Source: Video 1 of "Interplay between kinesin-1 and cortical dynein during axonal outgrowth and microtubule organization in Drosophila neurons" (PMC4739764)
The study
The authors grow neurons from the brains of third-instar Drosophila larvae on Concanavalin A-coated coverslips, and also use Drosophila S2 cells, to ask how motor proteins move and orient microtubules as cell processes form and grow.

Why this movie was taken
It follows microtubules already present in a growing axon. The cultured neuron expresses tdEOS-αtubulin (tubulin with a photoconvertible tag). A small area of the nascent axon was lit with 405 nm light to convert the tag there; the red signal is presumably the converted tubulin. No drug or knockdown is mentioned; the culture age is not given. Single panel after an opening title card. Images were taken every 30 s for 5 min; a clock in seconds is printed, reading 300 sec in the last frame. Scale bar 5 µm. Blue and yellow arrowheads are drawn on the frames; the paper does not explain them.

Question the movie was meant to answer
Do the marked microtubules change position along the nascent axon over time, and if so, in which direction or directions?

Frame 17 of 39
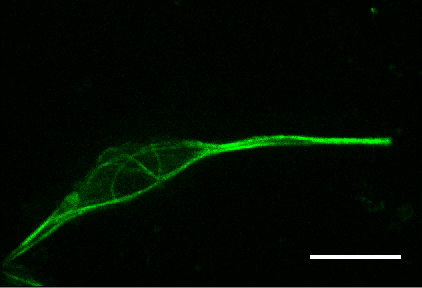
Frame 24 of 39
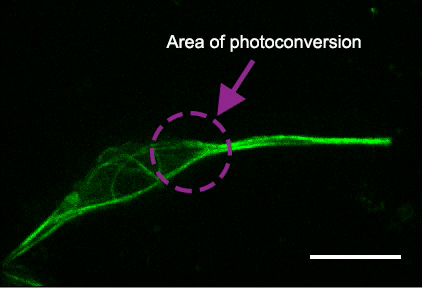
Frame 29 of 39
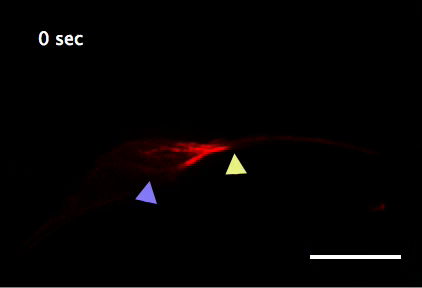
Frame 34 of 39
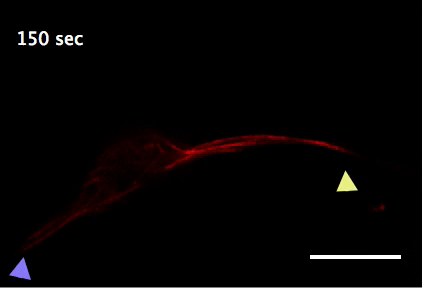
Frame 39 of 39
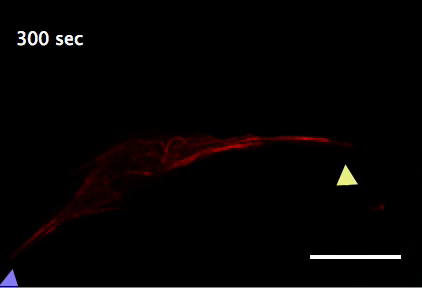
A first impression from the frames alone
Two neighbouring strands in the same shaft move independently: one runs, the other nearly holds. Seen: from 60 to 150 s the compact segment along one edge of the shaft advances about 3 µm. A second marked strand, along the opposite edge, ends bluntly partway along the shaft, and its end shifts only about 1 µm. Inference: flow, stretch or drift of the whole axon should carry both together, so the mismatch is direct evidence for relative sliding and does not depend on the uncertain movement in the opposite process. The slower strand may be anchored or crosslinked, or may have the other polarity and be the track that is pushed against. The notes judge sliding from the leading segment alone.

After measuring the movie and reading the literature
One axon microtubule segment outruns its neighbours
In the one young fly neuron filmed this way, a marked stretch of microtubules moved about 3 micrometres along the axon in 90 seconds while marked strands behind it advanced about 1 micrometre or less, most clearly in one 30-second step, as expected if microtubules slide past one another.

What cannot be tested comes first. This is one neuron with one leading segment, and none of the three other movies opened contains photoconverted tubulin. No polarity marker or motor depletion accompanies it. The decisive check, a kymograph along each edge, was tried on the compressed film and was inconclusive.

A patch at the base of a young fly axon was photoconverted and imaged every 30 s. The running segment is real: from 60 to 150 s its front advances 3.2 µm. The clearest step is 120 to 150 s, when the pattern moves 35-38 px, about 2 µm, and its rear end moves too. Meanwhile the proximal shaft shifts slightly backwards, the soma stays put and the substrate speck is steady. Drift and flow of the whole axon therefore fail. Two parts moving separately fit this step better than one uniform stretch (r = 0.94 and 0.92 against 0.83). But that holds for one of three intervals: in the two earlier ones a stretch of 25-31% fits about as well, though so large a stretch in 30 s is physically unlikely (inference). Between 90 and 120 s the rear does not advance.

The slow partner is less secure. It is at least two strands. The middle one's end gains about 1 µm, nearly all early; the lowest barely moves before 150 s at one threshold but scatters at others. Several 'blunt' ends fall on compression-block borders. The segment and the slow strands are mostly not side by side: a separate lower signal accompanies the leader along 19 of 33 columns at 60 s and 0 of 36 at 150 s. Swapping of strands between frames remains possible.

After 150 s the leader stalls and slips back, while the lowest end gains 0.9 µm, mostly shared with the shaft. This weakens, without excluding, a permanently anchored slow strand. Motor, polarity and crosslinking are untested.

The source paper uses the movie for a general statement that microtubules slide in both directions; neither of the figures opened, nor the other legends, shows or plots it. The nearest paper opened already describes individual microtubules moving asynchronously in fly neurons, and short ones moving through a stationary array. What remains is a modest internal control for this one neuron: marked material moved relative to its own axon. The biology is expected, and uncompressed, faster images would be needed to say more.

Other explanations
1) Whole-axon flow or stage drift, 3%: speck, soma and proximal shaft do not share the motion.
2) Stretch or bending of the shaft as the whole explanation, 10%: not excluded for 60-120 s, where 25-31% stretch would be needed per 30 s; poorer than two-part motion for 120-150 s. Arc length of the fitted axis varies 1% or less between successive frames over 60-150 s, which excludes a bending error but not stretch along the axis.
3) Strand swap, focus change or splitting, about 15% as the main explanation (more likely as a contributor to the lower-strand reading): strands cross and merge, lane correlations disagree, and the distal shaft disappears near x 355 at 150 s.
4) Polymerisation from converted subunits, under 5%: would not advance the rear or empty the old position.
5) Compression as the cause of the leader's motion, under 3% (no frozen block); as contributor to the 'blunt' lagging end, plausible.

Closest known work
NEAREST: PMC5544698 (passages opened) says sliding in Drosophila and Stop-and-Go transport are alike in that individual microtubules move asynchronously in both directions at motor rates, and describes short microtubules moving through a stationary array of long ones. Same in kind; there it summarises earlier work, and its own chick/Aplysia data show bulk movement. Left as new: only the measured numbers for this one neuron.
PMC4739764 (source, opened): same movie, general statement only.
PMC9635824 (passages): photoconverted patches flow back as an array at 0.53 µm/min in vertebrate neurites; bidirectional after actin loss.
PMC7021487 (passages): photoconverted tubulin in fly neurons, scored as fraction outside the zone.
PMC3823856 (passages): bulk translocation in fly neurons on fly matrix; contrast case.
PMC4639704 (passages): simulated motor-linked bundles.
PMC3676710 (direct predecessor): tried, not available, so overlap with it is unchecked.

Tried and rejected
Separate-lane correlation of lower strands: unstable (e.g. -17 px for the lower lane at 60-90 s while its end held). Block-copy test for frozen frames: none. Lane step-fit failed after frame 35, so later lower-end positions use thresholds. Uniform-stretch model: not rejected in 2 of 3 intervals, worse in 1 of 3. Printed arrowheads: not used as position marks.

